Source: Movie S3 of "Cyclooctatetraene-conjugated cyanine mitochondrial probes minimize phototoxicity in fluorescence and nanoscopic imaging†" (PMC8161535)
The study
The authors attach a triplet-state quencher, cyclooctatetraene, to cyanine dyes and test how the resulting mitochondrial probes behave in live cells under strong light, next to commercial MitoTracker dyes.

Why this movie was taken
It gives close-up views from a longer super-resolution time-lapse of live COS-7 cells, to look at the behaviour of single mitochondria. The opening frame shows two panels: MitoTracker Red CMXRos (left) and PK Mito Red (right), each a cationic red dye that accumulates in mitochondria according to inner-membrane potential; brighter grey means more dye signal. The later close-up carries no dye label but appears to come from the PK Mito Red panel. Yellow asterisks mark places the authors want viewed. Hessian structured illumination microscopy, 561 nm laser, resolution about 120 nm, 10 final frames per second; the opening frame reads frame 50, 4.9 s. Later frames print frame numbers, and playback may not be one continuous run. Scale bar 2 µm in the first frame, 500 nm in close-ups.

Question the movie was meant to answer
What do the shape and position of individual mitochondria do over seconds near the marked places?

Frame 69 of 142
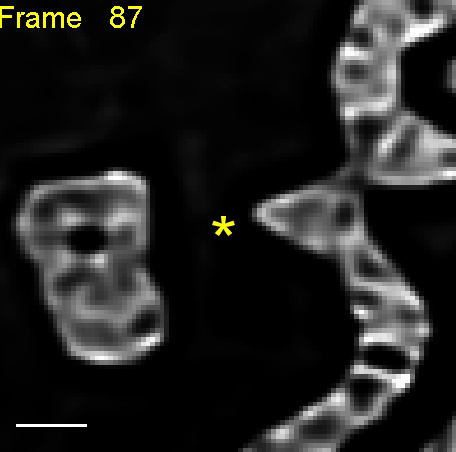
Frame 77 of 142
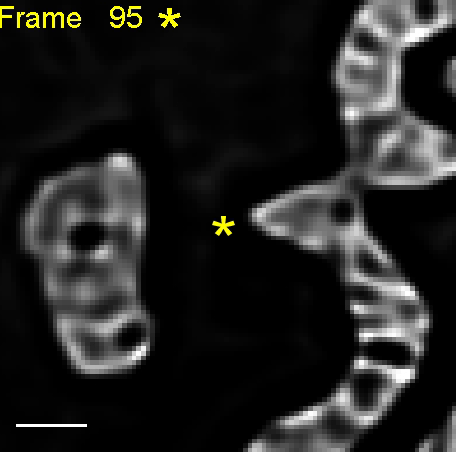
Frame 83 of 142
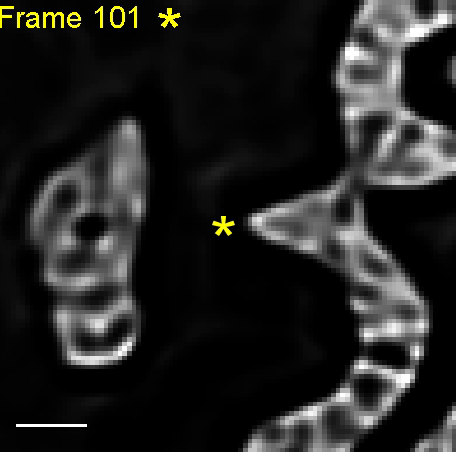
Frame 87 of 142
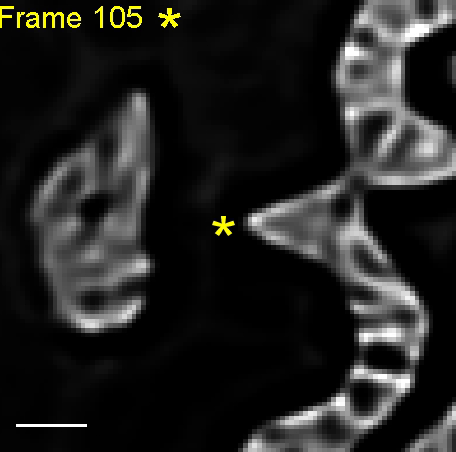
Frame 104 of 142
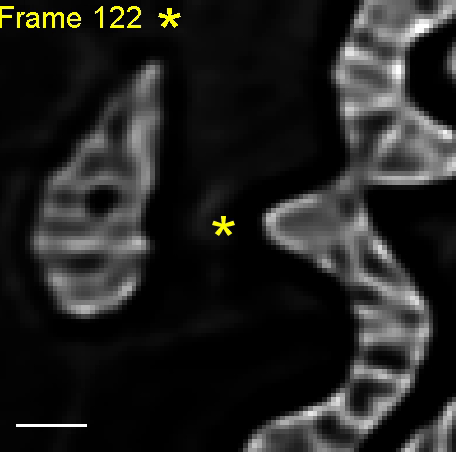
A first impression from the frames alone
The oval is pulled out from one corner, its rear lags and jumps forward, and the tip later snaps back faster than it grew. Seen: the edge is flat to about frame 73, then one corner rises into a taper. The rear stays put and then jumps between about frames 84 and 86. The tip becomes a fine point by about frame 117 and recoils at frames 120-122, blunting before the body rounds up. Established: motors and microtubule ends can pull mitochondrial membrane. Inference: the organelle acts as an elastic body under a point load, with an adhesion at the rear that fails first and a tip attachment that fails later. The stretch, rear release and tip release sequence could be used to estimate viscoelastic relaxation and adhesion strength in a living cell.

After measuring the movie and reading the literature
Stretched mitochondrion jumps at rear, then tip snaps back
In one event in one cell, a small oval mitochondrion is drawn out, its rear end jumps forward, and about three seconds later its pulled tip snaps back roughly four times faster than it grew; what pulls it and what lets go were not labelled.

Cells tug mitochondria with the cytoskeleton, and tubules drawn out by kinesin are well described. Does this oval behave as a stretched elastic body that loses its rear grip and then its tip? The tests that would settle it (labelled motors, microtubules and ER, nocodazole, raw frames) cannot be run here. The movement is seen; its cause is untested.

The movement is real in 1 event, in 1 organelle of 1 cell. From frame 73 one corner rises into a taper at about 0.38 µm/s. Over frames 84-88 the opposite pole jumps forward 275 nm, most of it in 0.2 s. The tip creeps on until frame 120, retreats at 1.5 µm/s for two frames, then slows to 0.17 µm/s. Length goes from 1.34 to 1.84 and back to 1.33 µm, while the rest of the field moves half a native pixel or less at each jump. Faint residual lines in the jump frames make the peak speeds approximate.

Several measurements go against the simplest elastic reading. The rear is no passive anchor: it moves backward 148 nm before the tip grows. The tip barely speeds up when the rear jumps, then stalls. The body stays long for 3 s afterwards, so its rear cannot have become free. After the tip snap, the rear and centroid move backward, which a freely contracting body would not do. In S2 position recovers about 70% by 17 s, waits until about 30 s, and only then nears its start. Recoil is not one exponential, and without force no stiffness or adhesion strength follows.

The best reading (55%) is two loaded attachments, a partial release at the rear and then release at the tip, with outside structures helping to draw the organelle back. Active retrieval by a motor or shrinking microtubule (25%) remains open, as does dragging by the ER.

Repetition is limited. The whole sequence occurs in 1 of 4 extension events measured. An abrupt ending occurs in 3 of 4, all in this same oval: the main event and two later rear-pole events in S2, each about 130 nm. The neighbouring bulge withdraws in slow stages.

The source paper shows this oval in Fig. 4B as tip extension-retraction, with events under 1 µm lasting 5-10 s. Its stills skip both jumps, and what I read gives no kinetics. Unequal speeds of the two ends are known in transported mitochondria. What is left as new is one example of a rear jump preceding a tip snap, with a staged backward return: a new case of a known kind.

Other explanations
1. Active retrieval: a reversing motor, or a shrinking microtubule end that stays attached (about 25%). For: rear and centroid travel backward, return is staged, late recoil is 0.17 µm/s. Against: first step of 1.2-1.9 µm/s followed by deceleration. Untested; no label.

2. ER reshaping drags or squeezes the organelle (about 12%). For: ER-like arcs move with the rear. Against: cause and following cannot be told apart.

3. Focus, drift or reconstruction change (about 3%). For: residual lines in frames 85 and 121; raw frames unseen. Against: rest of field moves 16 nm over 84-88 and 8 nm or less over 120-123; steady neighbour brightness and sharpness. S2 agrees but is the same reconstruction, so it is not independent evidence. Blending could distort speeds but not create the end states.

4. Light damage or swelling as the sole cause (about 2%). For: the oval is round by 200 s and CMXRos organelles swell. Against: fast, directional, reversible, and dimensions near starting values for over 100 s after. Light could still soften it.

5. Other or mixed causes, about 3%.

Comparison case: the neighbour's bulge retracts in slow stages, about 0.13 and 0.26 µm/s, without a snap. The snap is therefore not general to protrusions here.

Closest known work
Nearest: PMC8161535 (source, opened): the same event, shown as tip extension-retraction. Left as new: the rear jump about 3 s before the tip snap, the speeds, and the backward, staged return of the whole organelle, in one event.

PMC7478960 (opened, passages): KIF5B-driven dynamic tubulation in cells including COS-7; thin tubules rapidly extend and retract along microtubules. Same: pulled tip that can retract. Differs: passages read do not treat whole-body stretch, rear jump or recoil.

PMC10998583 (opened, passages): spontaneous and optogenetic kinesin pulling in COS-7; tubules divide or are retrieved. Same: tensile force makes protrusions that can go back. Differs: outcome studied is fission; word searches found no recoil kinetics.

PMC6013701 (opened, passages): rod mitochondria in Xenopus melanophores change length in transport, rear about 30% faster than the leading tip in retrograde runs, length can recover. Same: the two ends move at different speeds. Differs: no abrupt release or snap in the passages read.

PMC10008531 (opened, passages): cytoskeletal networks transmit forces to mitochondria and restrict them. Same: external coupling. Differs: no stretch-release event in passages read.

PMC10011603 and PMC7090928: search abstracts only, not opened; leads for mechanism.

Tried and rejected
Earlier wording that both ends pull outward together: narrowed, because outward moves are mostly sequential. 'Rear adhesion fails': narrowed to a partial loss, because the body stays long for 3 s. 'Springs back to its old place': narrowed, because return is about 70%, then a plateau, then a later step. Drift by phase correlation may be locked to the enlarged-pixel grid, so repeated by squared-difference matching; one attempt failed on a library argument. The a check whole-oval match over 120-123 gave only 8-65 nm, against 366 nm of tip travel, because it follows the body and not the thin tip. Single-exponential recoil rejected; slow term of the two-exponential fit unreliable (degenerate at threshold 20). Modulus and adhesion strength not derived. Tether or blending in frames 85 and 121 undecided. The neighbour bulge does not repeat the snap. Ten searches found no paper describing this sequence, which cannot show absence.

